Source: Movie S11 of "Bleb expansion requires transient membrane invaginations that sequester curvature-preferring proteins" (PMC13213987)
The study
The authors film blebs, rounded outward bulges that form where the plasma membrane detaches from the underlying actin cortex, in several cultured cell lines, and ask how the membrane and its proteins are arranged as blebs grow.

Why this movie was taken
It compares two membrane proteins in the same living cell before and after a stimulus used to induce blebbing. The cells are human melanoma M2 cells, kept without serum for 10 to 16 h; medium with 20% serum (equal volume) was added during imaging. Green is YFP-Piezo1, a mechanically activated ion channel; magenta is Scarlet-PD-L1, another integral membrane protein, used for comparison. Overlap looks white. Single panel, live fluorescence imaging. The printed clock runs from -35 to 424 s, about 5.7 s per frame (calculated from 81 frames); time 0 is presumably serum addition, but this is not stated. Scale bar 5 µm.

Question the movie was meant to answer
Where are Piezo1 and PD-L1 on the cell surface and its protrusions before and after serum is added, and do their distributions differ?

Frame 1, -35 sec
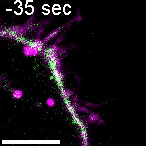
This serum-starved M2 melanoma cell is at rest, its membrane apparently still held to the cortex: the edge runs as a continuous line bent at one corner, with no clear rounded bleb. M2 cells are known to lack filamin A, an actin crosslinker, which weakens the cortex and makes them prone to blebbing. Serum lipids such as LPA typically activate RhoA and myosin II; the resulting pressure can push membrane off the cortex, and actin then reassembles beneath it. The experiment asks whether two proteins sharing this membrane enter such protrusions equally. Piezo1 is a large trimeric channel that bends the membrane into a dome; PD-L1 is a small single-pass protein and serves as the comparison.

Before stimulation they already differ. Both line the main cell edge, but the thin, filopodium-like or retraction-fibre-like processes outside it carry PD-L1 with very little Piezo1, apart from some overlap along one process near the corner. Relative to PD-L1, Piezo1 on these processes is only about a quarter of its edge level, so it is depleted there, not merely too dim to see. In other cells Piezo1's curvature preference keeps it out of filopodia (PMC9719557), which could explain this. Inside, PD-L1 fills large round bodies, probably endosomes or lysosomes, while Piezo1 shows only small puncta near the edge.

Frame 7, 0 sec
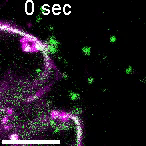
Until just before time 0, the resting cell holds its membrane on the cortex, with no bleb, while its endosomal traffic stays active. Near the corner, a PD-L1 body gives way within about 12 s to a long tubule reaching the edge, which is short again one frame later; this probably reflects endosomal tubulation, though delivery and uptake can't be told apart. Piezo1 puncta move separately. Piezo1 now overlaps PD-L1 along a few processes at the corner, so its exclusion there is only partial.

At 0 s the whole view changes in one frame: the edge splits into two rounded stretches around an indentation, processes vanish and both proteins appear diffusely over the interior. This fits serum addition disturbing the cell and shifting focus onto sloping membrane better than signalling, so I would not call the stretches blebs yet. The sudden Piezo1-channel spots outside lack PD-L1 and may be autofluorescent serum particles or material on the glass, rather than released Piezo1.

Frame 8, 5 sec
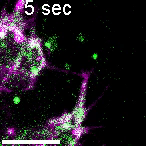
Within one frame the cell's margin reorganises again, and thin processes reappear, which supports a focus shift at 0 s rather than their loss. A faint PD-L1 strand now links the upper lobe to a tapering process, with almost no cell signal in the pocket between them. Such strands could be retraction fibres left on the glass as myosin pulls the margin inward, but about 5 s is early for a full serum response, so a change in focal plane may contribute.

The finest strand still carries PD-L1 with little Piezo1, the tapering process carries more, and its thick base carries both in full; the Piezo1-to-PD-L1 ratio rises several-fold from strand to base, so Piezo1 depends on the kind of protrusion. Both proteins also line the rounded upper lobe, roughly 2.5 µm across. It may be a first bleb or a fold; sustained growth would decide.

The free Piezo1-channel spots have changed position, and the one in the pocket lacks PD-L1, as drifting particles would.

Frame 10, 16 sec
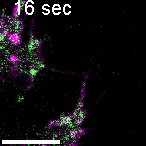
About 16 s in, the cell still has no growing bleb. The upper lobe doesn't swell; it loses its bright rounded rim, and its margin seems to run fairly straight from the upper process to the corner where the PD-L1 strand leaves. But the signal of both proteins across the view has fallen to less than half its 5 s level, across the lobe and processes together, so a continuing focus shift is likelier than removal from the membrane, and the lobe's true shape and tension can't be judged here. The strand and tapering process keep their positions, as anchored retraction fibres would. Serum-driven RhoA and myosin activity may be building, but nothing here shows it yet.

Two round PD-L1 bodies, probably endosomes, now stand out inside with little Piezo1, while a compact Piezo1-rich patch stays at the lobe's lower edge throughout.

Most free Piezo1-channel spots disappear, but the one in the pocket fades almost in place, so not all were drifting freely.

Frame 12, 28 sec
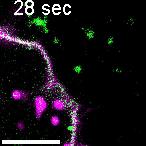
Nearly half a minute in, the cell still holds one largely continuous surface without an unmistakable bleb. By 22 s the upper lobe regains its sharp rounded rim, and by 28 s the former pocket lies inside the cell, its margin running on to the lower corner. Because the lobe's furthest point barely moves while inner bodies and outside particles reappear too, refocusing explains this better than rapid filling. That weakens my myosin-pulled retraction reading of the pocket.

Where the two convex stretches meet, both proteins spread over a broader wedge, probably sloping or folded membrane. Along the main edge they largely overlap, so neither shows gross depletion since serum. A faint process at the lower corner again carries PD-L1 without detectable Piezo1. PD-L1 still fills probable endosomes, one tapered; a separate compact Piezo1 spot sits just inside the edge, suggesting different trafficking pools or, less interestingly, an adhering particle.

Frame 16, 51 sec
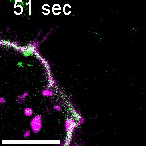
By 51 s the cell seems to be drawing its margin in rather than inflating a bleb, as would be expected if serum is raising myosin contractility, though activity isn't measured here. After a jump by 33 s that refocusing could explain, the upper margin creeps steadily inward, by roughly half a micrometre at its corner, while the outer ends of two processes stay about where they were. This partly revives my retraction-fibre reading. These processes still carry PD-L1 with little detectable Piezo1.

At their base, a Piezo1-rich patch appears by 33 s and then moves with the retreating corner, so it belongs or adheres to the cell, unlike the outside particles, all but one of which vanish at once. Gathered membrane or a Piezo1-containing vesicle could explain it. Lower down, a large PD-L1 body, probably an endosome, sits against the margin from 33 s; by 51 s the edge beside it forms a small angular point carrying both proteins, too small and angular to call a bleb.

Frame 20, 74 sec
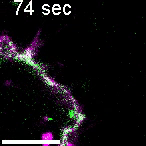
The cell goes on drawing in its upper margin, and unevenly, which fits myosin-driven contraction against scattered attachments. The convex upper edge flattens steadily, moving inward by up to about 0.9 µm, while the lower point holds its place, probably anchored. At the upper corner the base retreats but the shorter process keeps its tip in place, strengthening the retraction-fibre reading. Its base widens into a PD-L1-rich wedge; Piezo1 stays mostly at the root.

From about 62 s, beyond that corner, membrane lifts outward into a hazy bulge about 1.5 µm deep, cut off by the field. Its outer part is mainly PD-L1, with both proteins further in. It could be an early bleb, ruffle or tilted fold.

The lower point persists, its angular shape still arguing against a bleb. Just inside, a Piezo1-rich patch separates from the edge by 68 s without PD-L1, possibly an internalised vesicle. PD-L1 bodies largely leave this region, by transport or moving out of focus.

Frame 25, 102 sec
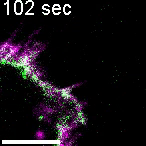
The cell is still being drawn in around scattered attachments, but it now probably forms its first small bleb. The membrane lifted beyond the upper corner rounds into a hollow loop about 1.5 µm deep by 79 s, with a margin carrying both proteins still running beneath it, as expected when membrane leaves the cortex. By 91 s the loop is lost in a PD-L1-rich tangle trailing fine processes, as a collapsing bleb could leave, though the field cuts it off and a ruffle can't be excluded. Piezo1 stays concentrated along the tangle's inner border.

The upper corner itself retreats by another 0.7–0.9 µm and the adjoining margin turns slightly concave, as contractility would produce, while a fine process there ends about where it did at 74 s, like a retraction fibre.

From 85 s a new spike on the upper margin lengthens to nearly 2 µm, mostly PD-L1 beyond a shared base. Filopodial growth or an older fibre entering focus fits better than fresh retraction, since the margin retreats little here.

Below the lower point, PD-L1-rich haze thickens outside the margin, perhaps membrane beginning to lift. The Piezo1 patch at the point disperses after 91 s as both proteins spread diffusely nearby, so membrane tilt or focus competes with vesicle transport.

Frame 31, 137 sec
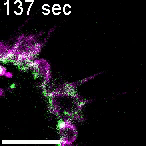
The cell now makes two convincing blebs, as expected when contractile pressure lifts membrane off a weak cortex. A round, hollow one about 1.5 µm wide is clear by about 108 s at the lower margin, where the PD-L1 haze had thickened. Below the upper corner, membrane lifts by 125 s and is a dome by 131 s.

PD-L1 outlines both blebs, while Piezo1 is sparse there and stays along their bases, brightest at the lower neck beside PD-L1. The lower bleb's outer rim keeps a Piezo1-to-PD-L1 ratio about a third of the margin's for nearly 30 s with little growth. That doesn't exclude slow entry: mobilities measured in other cells would carry Piezo1 only about 0.5 µm (PMC9719557) to nearly 3 µm (PMC6685976) in that time. Piezo1 could also be held at the cortex or by inward-folded membrane at the base; micrometre-scale outward curvature alone is a weak cue.

Between them, an inner boundary closes off a hollow compartment lined by both proteins almost as the margin is, perhaps left as the cell body retracts, so exclusion isn't universal. Its PD-L1-rich spike extends over 1 µm after 125 s while its base barely moves, favouring filopodial growth over retraction, unless focus reveals it.

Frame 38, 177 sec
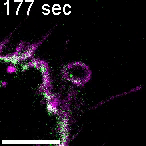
The cell is now cycling its blebs, the turnover expected when cortex reassembles under one patch of membrane while pressure detaches another. The lower bleb loses its hollow by about 160 s and is absorbed into a nearly smooth margin carrying both proteins. The inner compartment's outer wall blurs away too, so collapse or leaving focus are both possible.

Between 166 and 171 s, a rounded membrane about 2.3 µm across appears beyond the margin, then barely changes. Probably it is a new bleb attached outside this plane, though a free vesicle is possible; its sudden arrival may mean it swelled into focus. PD-L1 traces the whole rim, while Piezo1 is sparse, mostly on the cell-facing and lower parts, so it is depleted rather than absent.

The corner dome persists, and Piezo1 shifts from its base toward its rim, perhaps as cortex rebuilds. Beyond the collapsed compartment, a PD-L1 fibre with little detectable Piezo1 keeps its far tip fixed, supporting a retraction fibre.

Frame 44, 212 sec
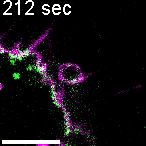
The cell is taking in older blebs while a new one probably rises. The corner dome sinks over the interval as the indentation below it fills out by about 0.7–0.9 µm, leaving one oblique margin, as expected when rebuilt cortex pulls a bleb flat. Piezo1 and PD-L1 overlap more on this flattened membrane.

From about 194 s, a thin arc lifts off the lower margin and widens, though the field cuts it off. PD-L1 marks it faintly, Piezo1 is sparser, and the margin at its base carries both, repeating the earlier bleb pattern.

The rounded membrane outside is drawn about 0.6 µm toward the cell as a whole while narrowing only slightly, and by 206–212 s it trails a PD-L1 strand. Such a strand suits a retracting bleb with an outer attachment better than a free vesicle, although its neck stays unseen. After about 40 s PD-L1 still traces its whole rim, while Piezo1 remains patchy, strongest along the lower rim and somewhat higher on the far side than at first. Gradual entry, returning cortex or retention nearer the cell could each give this, so the pattern doesn't choose between them.

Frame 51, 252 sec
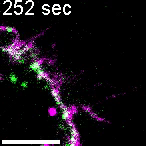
The cell runs both halves of the bleb cycle at once, as expected when rebuilt cortex pulls in some membrane while pressure detaches more elsewhere. The outer rounded membrane narrows from about 2.1 to 1.5 µm by 229 s, and by 240 s only a PD-L1-rich tuft at the margin remains, which supports an attached, retracting bleb over a free vesicle.

The lower arc becomes a hollow bleb by 223 s, then its visible side draws in by about 1.5 µm after 229 s. Its rim, at first faint and mainly PD-L1, brightens with both proteins. Piezo1 may re-enter as cortex returns, though shrinkage also packs membrane together. A PD-L1 strand left outside is probably a retraction fibre.

Between 229 and 246 s a new bleb rises about 1.8 µm from the upper margin. PD-L1 outlines it, while Piezo1 stays mostly at its base, except for one compact spot on the rim at 252 s. Exclusion is therefore incomplete, unless that spot is a vesicle or adhering particle.

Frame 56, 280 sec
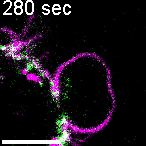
The cell throws out its largest bleb yet, the burst expected when pressurised cytoplasm pushes through a break between membrane and cortex. Nothing rounded is visible at 269 s; a 2.5 µm bleb stands on the margin at 275 s, and by 280 s it is about 5 by 7 µm. Swelling into the focal plane may add to this speed.

PD-L1 traces the whole rim, while Piezo1 is almost undetectable there yet strong at the neck: relative to PD-L1, Piezo1 on the rim is under a third of its level along the margin. Stretching alone should thin both proteins alike, so Piezo1 is held back. Cortical attachment, slow entry or a preference for inward-folded membrane at the base could do this, and this bleb is too young to separate them. The lower rim springs from the earlier PD-L1-rich tuft, possibly a reserve of folded membrane.

At 275 s a margin with both proteins still crosses the base; by 280 s it has a gap, suggesting the neck opened into this plane. Scattered Piezo1 spots without PD-L1 just inside may be swept-in vesicles or material from that margin.

The upper bleb flattens slightly, and its Piezo1 spot is gone by 269 s.

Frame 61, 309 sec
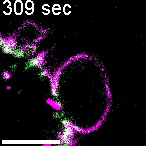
The cell has stopped inflating its giant bleb, as happens when cytosolic pressure falls or membrane supply runs out. From 280 s the bleb holds its size, rounds slightly and draws its far side in by only about 0.3 µm, so cortex-driven retraction has barely begun, if at all.

After roughly 30 s PD-L1 still traces the whole rim, dimmer on the upper far side. Piezo1 stays concentrated at both neck edges, with only scattered signal beyond; brief Piezo1 spots inside don't build up. Retention at the cortex fits, but over a rim this long, slow diffusion from the neck remains possible. The Piezo1 spots I suggested were swept in are mostly gone by 286 s.

An elongated PD-L1 body without Piezo1, probably a tubular endosome, travels about 3 µm to the neck opening, faster after 298 s, by motor transport or cytoplasmic flow.

On the upper margin, haze resolves into a hollow, angular protrusion without gaining height, so refocusing may contribute. PD-L1 outlines it; Piezo1 favours its base.

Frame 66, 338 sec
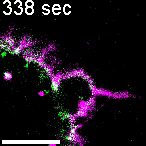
The cell now retracts its giant bleb, as expected once a contractile cortex rebuilds under the membrane, though actin isn't labelled. The bleb shrinks from about 5 by 7 to 3.5 by 4 µm, mostly after 315 s. A knob on its far rim becomes a PD-L1-rich strand about 3 µm long, with little Piezo1. From 326 s the strand's outer end barely moves while its base retreats, as a retraction fibre would; because that end lies beyond the bleb's earlier rim, the attachment was probably out of focus.

About a minute after the bleb appeared, Piezo1 is still strongest at the neck edges, but its total signal along the shrinking rim has more than doubled, while PD-L1's has risen only about half as much again. Crowding by shrinkage should concentrate both alike, so Piezo1 is probably also being added to the rim, by following returning cortex or by spreading from the neck.

The PD-L1 body stretches into the neck at 315 s, then vanishes. A larger PD-L1 mass inside the far rim at 338 s could be a carried-in endosome or folded membrane; its origin isn't traceable.

The upper protrusion collapses into fuzzy, probably folded membrane carrying both proteins.

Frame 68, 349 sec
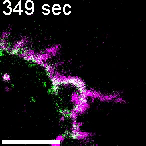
The cell keeps hauling in its giant bleb, probably as myosin contracts cortex rebuilt under the membrane. The far rim retreats about 0.8 µm in 11 s, leaving a bleb of roughly 2.7 by 3 µm. Piezo1 now overlaps PD-L1 continuously along the upper and far rim, much more than at 338 s: its signal there rises again while PD-L1's doesn't, although PD-L1 is near the top of the display range. That fits Piezo1 entering with cortical return or spreading from the neck, on top of any membrane crowding.

By 344 s a round PD-L1 body separates from the thickened lower far rim, so the earlier mass was probably both an endosome and folded membrane. The trailing strand, still mainly PD-L1, becomes wavy and its visible end shifts inward or fades, suggesting lost tension or detachment; I can no longer call that end fixed.

On the upper margin, the fuzzy membrane draws into a PD-L1-rich process with little Piezo1. Deep inside, one body carries both proteins throughout, while other bright PD-L1 bodies lack Piezo1, so their trafficking pools partly overlap.

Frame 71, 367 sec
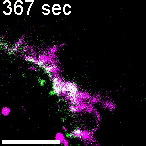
The cell finishes retracting its giant bleb while opening a new one beside it. Contraction may squeeze cytoplasm from the old bleb toward a weak site, though pressure isn't measured. The old bleb's hollow closes mostly between 355 and 361 s, leaving crumpled membrane. Piezo1 becomes strong in the part nearest the cell, whereas the outer folds stay mainly PD-L1. Crowding alone should concentrate both proteins alike, so this unevenness favours Piezo1 following returning cortex or spreading from the neck.

Just below, a margin carrying both proteins is still intact at 355 s; by 361 s a hazy PD-L1 arc bulges from it, and by 367 s a hollow bleb reaches about 2 µm outward. PD-L1 traces its thin rim faintly. Piezo1 is barely detectable there, remaining as scattered signal across the base and a brighter patch at the lower neck. Stretching probably dilutes both proteins, so some residual Piezo1 could go undetected.

The trailing strand draws in its outer end and fragments, supporting detachment.

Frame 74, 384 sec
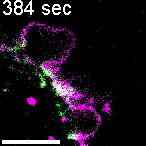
The cell launches a second giant bleb, this time from the upper margin, as its membrane breaks away from weak cortex under pressure. At 372 s that margin carries only spikes and folds. By 378 s a bleb about 2 µm wide stands there, and by 384 s it measures roughly 4.7 by 3.5 µm, with a shallow dip suggesting a second lobe swelled from the first.

The PD-L1-rich folds beside it largely disappear as it spreads over them, supporting folded membrane as a reserve. PD-L1 traces the whole rim; Piezo1 is barely detectable except near the neck on the far side from the older blebs. A margin carrying both proteins crosses the base at 378 s, then is thinner and broken at 384 s, probably as the neck widens.

The lower bleb stops growing. After about 20 s its rim remains mainly PD-L1, with Piezo1 brightest at the lower neck. Between the two, the old giant bleb's crumpled membrane packs against the cell, still richest in Piezo1 on its inner side, as retention at the cortex or in infolded base membrane would both predict.

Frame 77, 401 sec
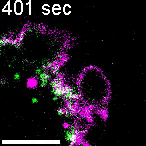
The cell now inflates a third large bleb while its lower bleb collapses, so cytoplasm may be passing from one to the other, although shared pressure across the cell could do the same. At 390 s only PD-L1 haze lies outside the crumpled membrane of the first giant bleb. By 395 s a round bleb about 2.7 µm across stands there, lengthening to about 3.4 µm by 401 s. It meets the PD-L1-rich folds at its lower side, again suggesting folded membrane as a reserve, though its neck isn't resolved and it may have swelled into focus.

PD-L1 traces this rim, with Piezo1 barely detectable there but strong in the nearby cell-side band. The lower bleb's hollow closes mostly after 390 s, leaving PD-L1-rich folds with Piezo1 concentrated toward the cell, repeating the first giant bleb's pattern.

The upper bleb stops growing and its rim becomes hazy and angular. The margin across its base has nearly gone, consistent with cortex breakdown or focus change, yet Piezo1 remains sparse on its rim.

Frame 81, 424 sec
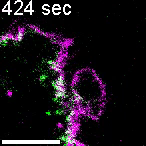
The cell slows its burst and begins gathering its blebs in, as expected when rebuilt cortex starts to contract, though actin isn't labelled. The third bleb stops growing after about 407 s and shifts roughly half a micrometre cellward. The PD-L1-rich folds beneath it thin into a hollow lower rim, which suits unfolding reserve membrane. Nearly 30 s after the bleb appeared, its far rim remains mainly PD-L1, its Piezo1 share unchanged; Piezo1 joins it chiefly on the lower cell-facing wall, near the probable neck.

The upper bleb sinks by about 0.4 µm into an angular edge, gathering PD-L1 at its corner. Both collapsed blebs pack tighter against the cell, Piezo1 still favouring their inner side. The large PD-L1 body disappears after 407 s, by movement or focus.

Overall, both proteins share the main edge before and after serum, but PD-L1 enters thin processes and fresh bleb rims far more readily. Piezo1 stays near bleb bases and overlaps more during some retractions. The depletion is too strong and repeated for weak signal to explain, but cortical retention, inward-folded membrane at the base and slow entry remain open in this one cell. In other cells, loss of Piezo1 from thin tethers doesn't need a cytoskeleton (PMC9719557).

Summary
Blebbing reflects a contest between cytoplasmic pressure, which lifts membrane off a weak cortex, and cortical rebuilding, which pulls it back. Actin, myosin and pressure weren't measured, so those causes come from other work. At rest (-35 s), Piezo1 and PD-L1 share the main edge, while thin processes carry mostly PD-L1. The view shifts abruptly at 0 s, probably with serum addition, and refocusing clouds the first half minute. By 51–102 s, the cell draws in its upper margin around anchored, retraction-fibre-like processes; a small probable bleb rounds up at the field's border by 79 s and is lost in folds by 91 s. Convincing blebs appear by about 108–131 s, then form and retract in turn through 252 s. The largest bursts out at 275–280 s, holds its size until about 309 s, and retracts by 361 s, leaving crumpled membrane. Further large blebs follow at 361–367, 378–384 and 395–401 s before growth slows by 424 s. PD-L1 outlines fresh blebs; Piezo1 stays mainly near their bases and joins the rim during some retractions.

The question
Before serum, both proteins line the main edge, but thin processes are mostly PD-L1, with Piezo1 on a few (-35 s). After serum they still share the edge (51 s). On blebs their distributions differ: PD-L1 traces whole rims, while Piezo1 is sparse or patchy and strongest near necks or cell-facing membrane (212, 280, 424 s). The Piezo1-to-PD-L1 ratio is about 0.2 on fresh large rims and thin processes against roughly 0.5–1 along the edge; equally dim areas with both proteins keep edge-like ratios, so weak signal doesn't explain the difference. On the retracting giant bleb, rim Piezo1 rises well beyond PD-L1 (309–349 s), so crowding isn't the only cause. The movie clearly shows different distributions in this cell. It has no bleb before serum for comparison, and it cannot separate cortical retention, preference for inward-folded membrane at the base and slow entry. A companion movie of HT1080 cells shows Piezo1 gathering with the membrane-bending protein FBP17 at bleb bases, and in HeLa cells Piezo1's absence from thin tethers doesn't need a cytoskeleton (PMC9719557), so curvature is a serious alternative to cortical retention.

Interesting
1. Collapsed blebs stay layered, with Piezo1 toward the cell and PD-L1 in outer folds (367–424 s). Piezo1 may follow rebuilding cortex, sit in inward folds at the base or spread from the neck. The pattern recurs in two blebs; its cause is uncertain. Label actin, ezrin and FBP17, photobleach Piezo1 at the neck and on the rim, and delay actin regrowth.

2. PD-L1-rich folds precede or border several blebs, and some thin as the bleb expands (384, 407–424 s). They may store membrane for later blebs. I am moderately confident, given focus changes. Volumetric imaging with a lipid dye and photoconverted folds would trace that membrane.

3. Many internal PD-L1 bodies lack Piezo1, and Piezo1 spots inside often lack PD-L1, although one body carries both (338 s). The proteins may use partly separate trafficking routes. The separation is fairly clear, but compartment identities and origins are unknown. Rab5, Rab7 and Rab11 markers plus surface pulse-labelling would test this.

